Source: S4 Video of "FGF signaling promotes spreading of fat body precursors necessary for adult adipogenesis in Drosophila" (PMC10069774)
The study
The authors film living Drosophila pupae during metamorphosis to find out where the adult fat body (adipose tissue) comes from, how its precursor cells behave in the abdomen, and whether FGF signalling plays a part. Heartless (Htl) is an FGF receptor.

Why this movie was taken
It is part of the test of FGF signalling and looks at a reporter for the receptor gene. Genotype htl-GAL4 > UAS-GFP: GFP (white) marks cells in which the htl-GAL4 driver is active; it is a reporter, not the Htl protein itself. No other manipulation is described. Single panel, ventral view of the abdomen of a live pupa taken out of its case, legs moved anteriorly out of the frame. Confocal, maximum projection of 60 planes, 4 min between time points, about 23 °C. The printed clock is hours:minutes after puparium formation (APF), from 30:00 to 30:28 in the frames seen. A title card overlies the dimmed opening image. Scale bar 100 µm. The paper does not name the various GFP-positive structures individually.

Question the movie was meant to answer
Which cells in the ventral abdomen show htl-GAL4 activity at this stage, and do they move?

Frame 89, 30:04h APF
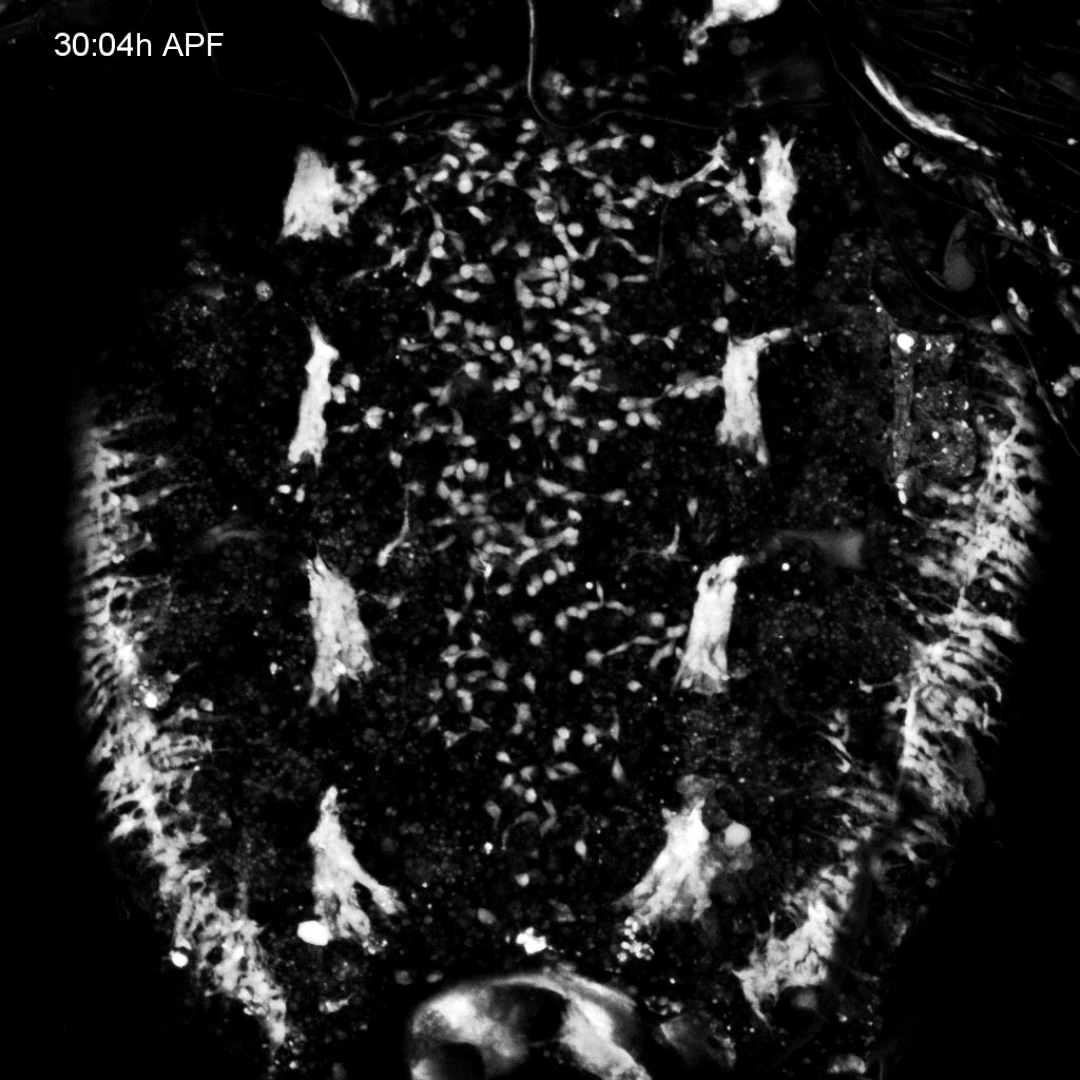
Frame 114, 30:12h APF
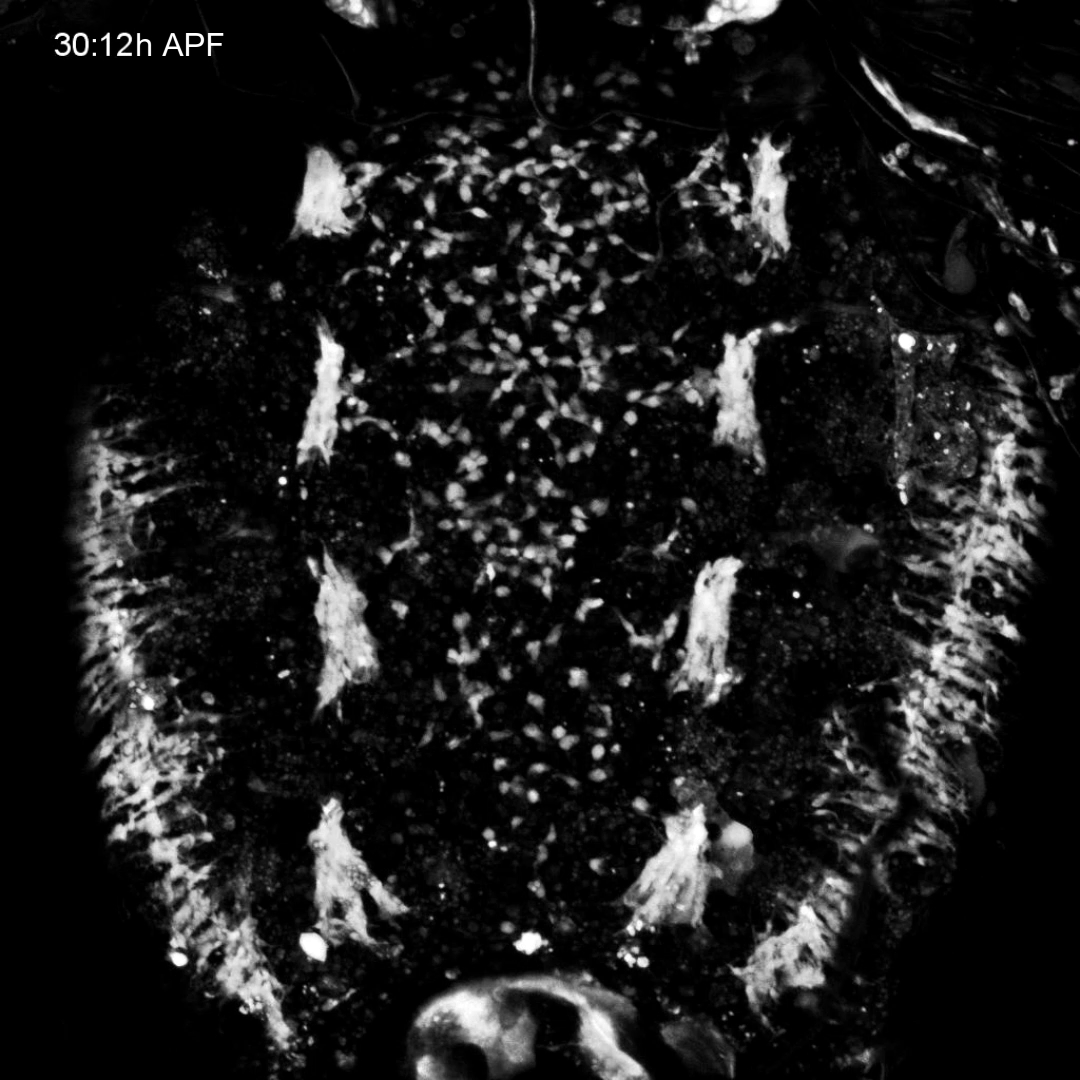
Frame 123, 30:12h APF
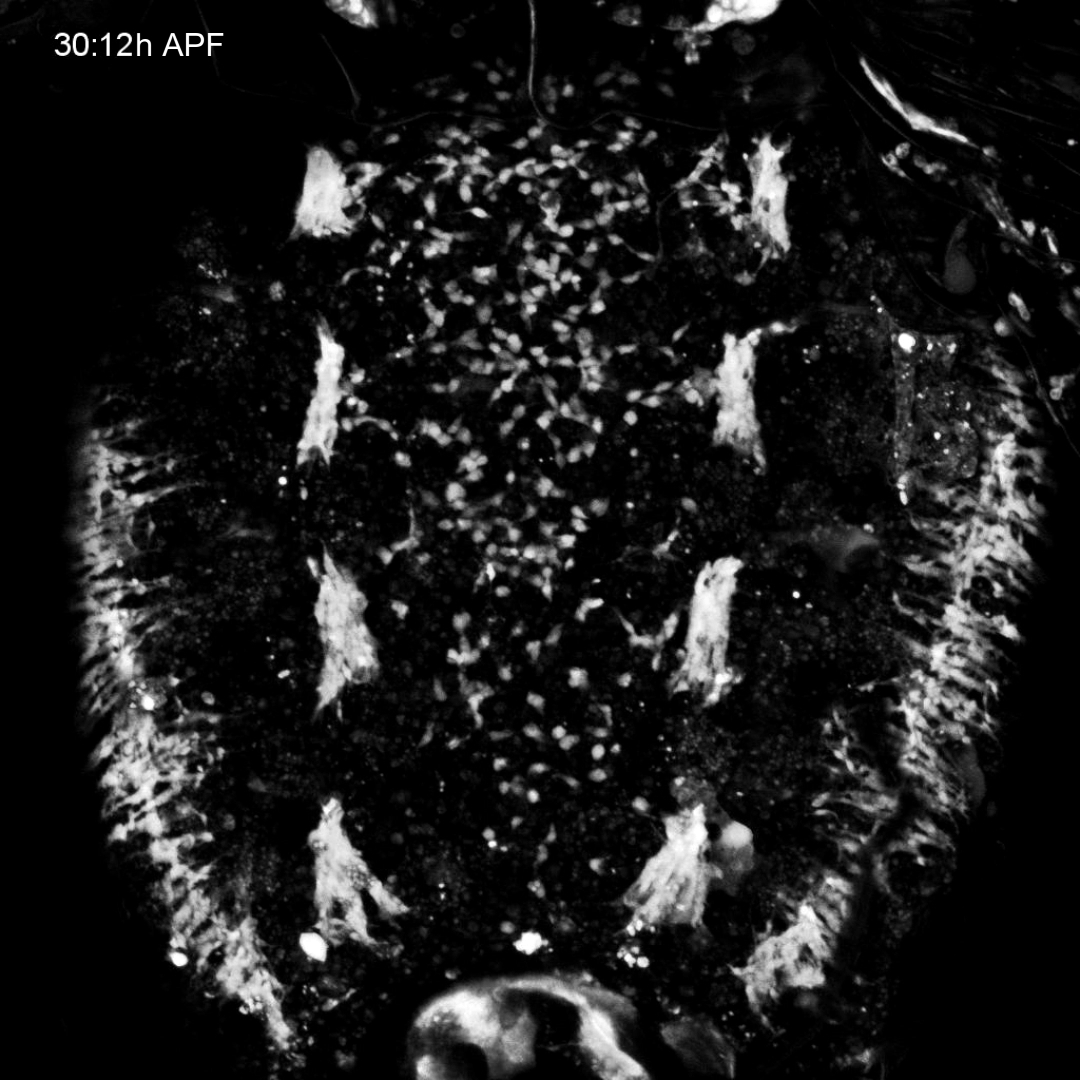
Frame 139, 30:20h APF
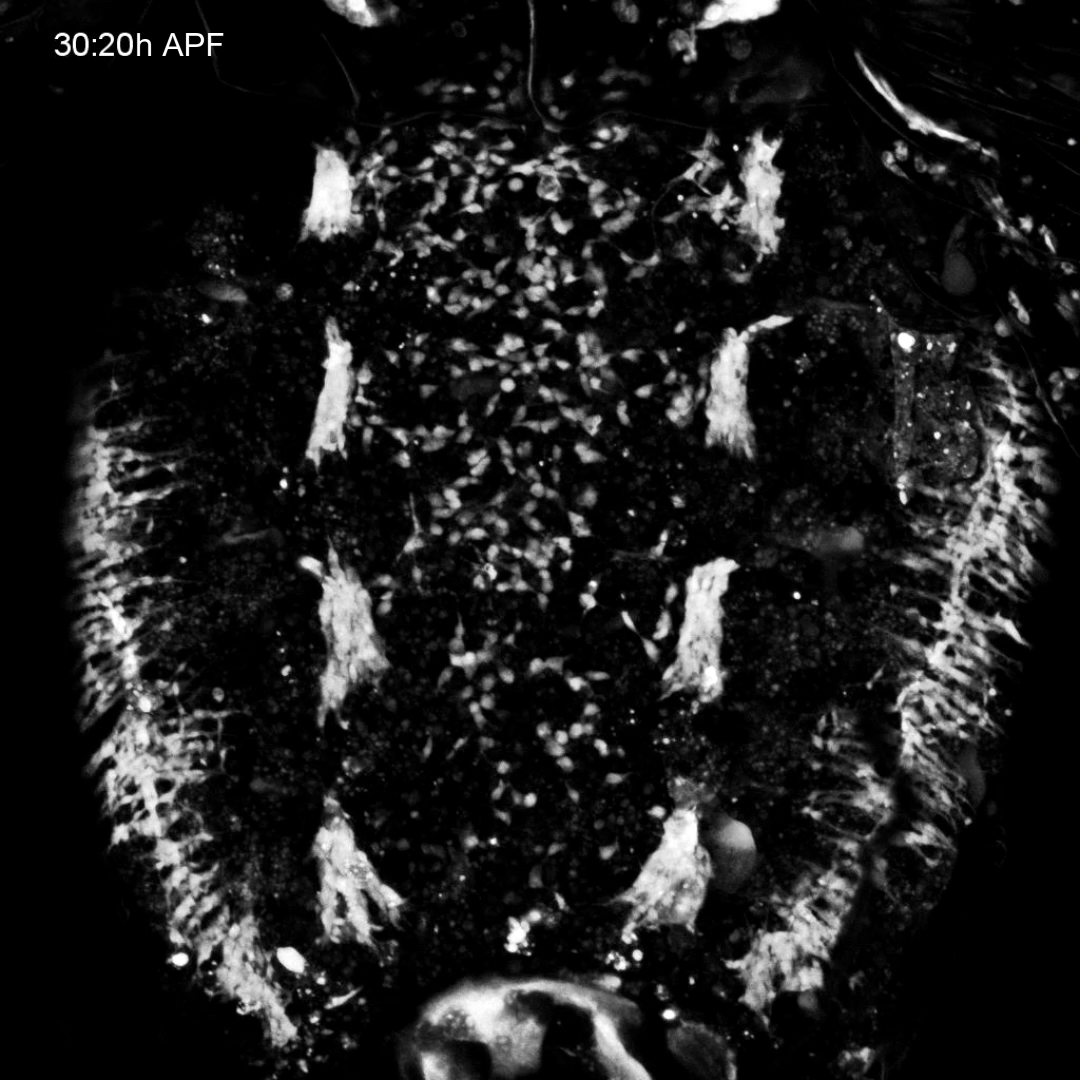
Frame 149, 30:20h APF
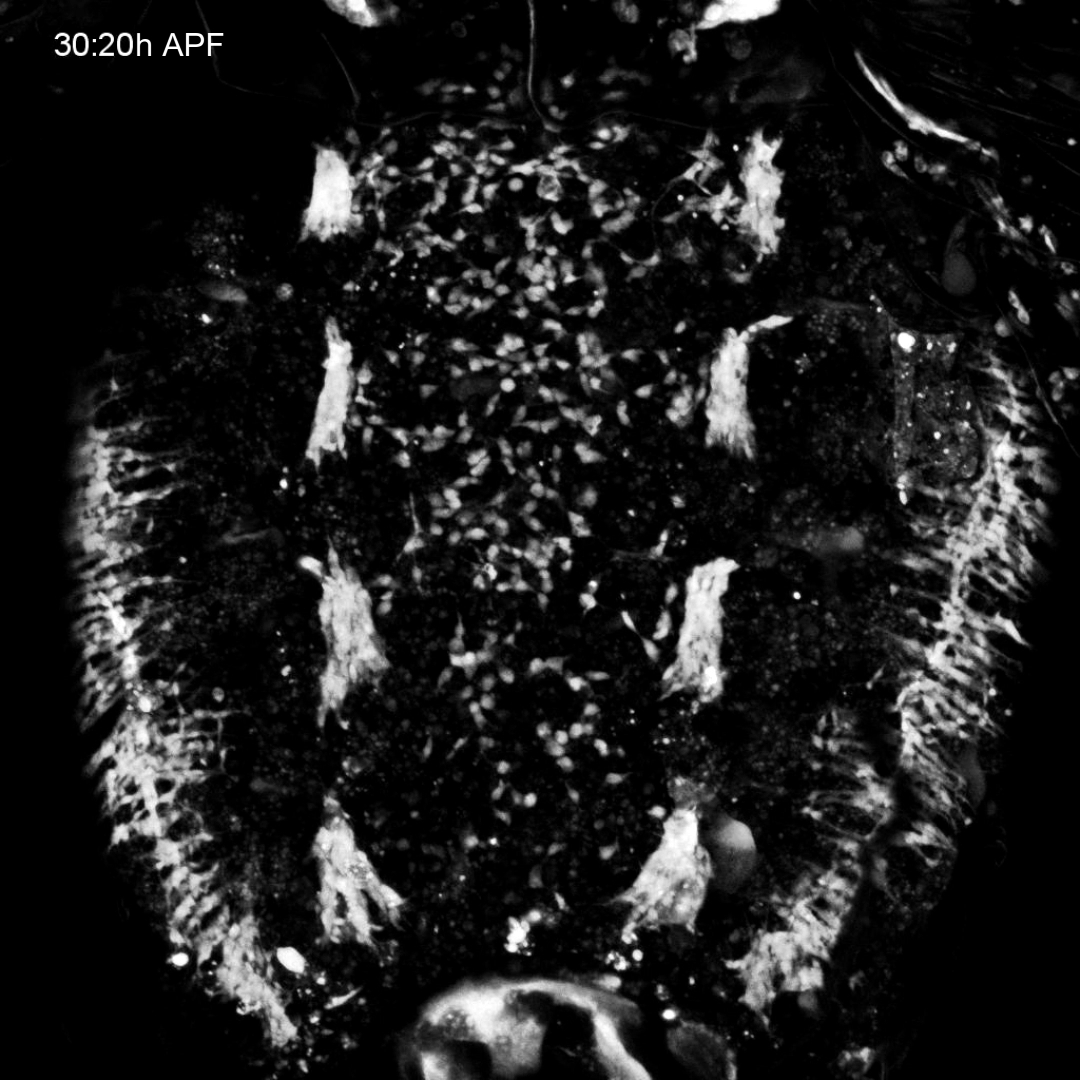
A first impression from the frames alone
The left and right bands are drawn together in a graded way, most in the anterior pairs and least in the most posterior. Seen: both members of each pair move inward at a nearly steady pace while keeping their form. Earlier measurements put the closure at about 9 to 10% for the first two pairs, 7% for the third and 5% for the last. Lateral bright spots stay put, so the whole body has not shifted or rotated. Inference: the tissue anchoring the muscles probably narrows in an anterior-to-posterior gradient, through epidermal replacement or convergence. The drift also carries the midline cells, so their own migration can be judged only after subtracting it. The background does not mention this movement.

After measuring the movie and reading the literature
Pupal belly muscles drawn inward, least at rear
In the one fly pupa that could be measured, all four pairs of muscle-like bands beside the belly midline moved inward over 28 minutes, the front two pairs by about 11% and the rear pair by 5%, probably riding on the already reported shrinkage of the larval belly skin.

The cause of this movement could not be tested: no available movie marks epidermis or tendon cells, the depth stack is lost, and bands are labelled in one animal. What follows is a sound measurement with an inferred mechanism. 

Eight muscle-like bands flank the ventral midline in four pairs. All four pairs close in. Over eight true time points the closures are 10.7, 11.1, 8.3 and 5.0% from front to back (32, 31, 20 and 11 µm in 28 minutes), nearly steady, with errors under about 1 µm; segmentation agrees. The first two pairs do not differ, so the first reader's gradient is really a plateau and a fall. 

The two sides move oppositely, so stage drift is not the cause. But the sides are unequal, the left flank moves inward 5-11 pixels and the hindgut-like structure slides 23 pixels rightward; only right-hand references stay put. A hidden change of tilt or depth is not excluded. 

The bands do not move alone. Dim texture and the precursors between them move inward together, falling to zero at the midline. The precursor zone narrows by 11.5, 8.0, 5.6 and 1.5% front to back, with a method that recovers imposed compression. Precursor convergence in this clip is thus largely matched by carriage with the bands. Lengthwise stretch is not consistent. 

The source paper supplies the likely driver: 'ventral contraction' at about 32 h, as histoblasts replace larval epidermis. S3 and both S2 fields show precursor convergence. Fig 5F shows the bands, unlabelled and still. 

Evidence on whether the rear generally contracts less is mixed. S3 strain summed over 30-33 h is about -19, -22, -9 and -4% front to back, in favour. Against: at the matching clock time S3 barely contracts and shows no row difference; S2 control spreads shrink about 38, 43 and 57% in the first three rows, the opposite order; srp-RNAi spreads give 29, 47 and 27%, undecided. Spread is confounded by migration, a flow test of S2 gave no output, and S2 control and S3 may be the same pupa. A delay at the rear and a lasting difference look alike in 28 minutes. 

Muscle identity rests on resemblance to the adult layout. Overall: a real movement, mostly a consequence of a contraction already reported in the nearest paper, PMC10069774. What remains new is that the bands are carried too, at a measured rate and unequally in one pupa, and that precursor tracks at this time need tissue movement subtracted.

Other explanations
1. Whole-body drift or rotation (under 3%): for, unequal left and right shifts and the hindgut shift; against, the two sides move oppositely. A mid-point shift of +3 to +7 px (pairs 1-3) cancels from pair separation. 
2. Tilt, sinking or curvature change hidden by the 60-plane projection (about 12%): depth is lost, so it cannot be excluded. Against: right flank and body outline stay nearly put and the bands keep their form. For: left flank also moves inward. 
3. Bands moving over still epidermis (about 10%): against, nearby texture and precursors move with them; but that texture is not identified as epidermis. 
4. The difference between pairs is individual variation, mount asymmetry or a short time lag (about 45% for the difference alone): bands in n = 1 pupa. S3 strain summed over 30-33 h from half-hour medians is about -19, -22, -9, -4% front to back, in agreement. S2 control cell-spread width falls about 38, 43 and 57% in rows 1-3, the opposite order; srp-RNAi falls about 29, 47 and 27%; row 4 is unusable. S3 spread widths fall about 44, 59 and 38% in rows 1-3. 
5. Convergent extension: no consistent lengthwise gain, not supported.

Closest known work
Nearest: PMC10069774 (source, opened). Same: ventral contraction at this stage, read from precursors and attributed to epidermal replacement. Left as new: the bands move too, with a measured rate, and in one pupa the rear pairs move less. 
PMC3314956 (passages opened): larval epidermal cells migrate to the dorsal midline and constrict; same kind of process, dorsal, segment A2. 
PMC2672598 (passages opened): ventral nests form pleurites and sternites; no segmental contraction rate seen. 
PMC4538364 (passages opened): histoblasts replace larval cells; no muscle displacement seen. 
PMC5702315 (passages opened): adult ventral muscles form one lengthwise group per hemisegment beside the midline; supports band identity only. 
PMC4207640 and PMC8967408: search hits, not opened. Reference 24 of the source was not read, so prior description of ventral segmental timing cannot be ruled out.

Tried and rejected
Drift or repeated frames as the cause. Lengthwise extension. Looking for bands in S1, S2, S3 and S5: not labelled. Row-by-row flow in S2 returned no output, so that test is missing; cell-spread widths replaced it and are confounded by migration and noisy where cells are few. A check whether S2 control and S3 show the same pupa scored 0.29 and settles nothing, so they may not be independent animals. The S3 strain estimate was not itself tested on imposed compression; only the main-movie version was.

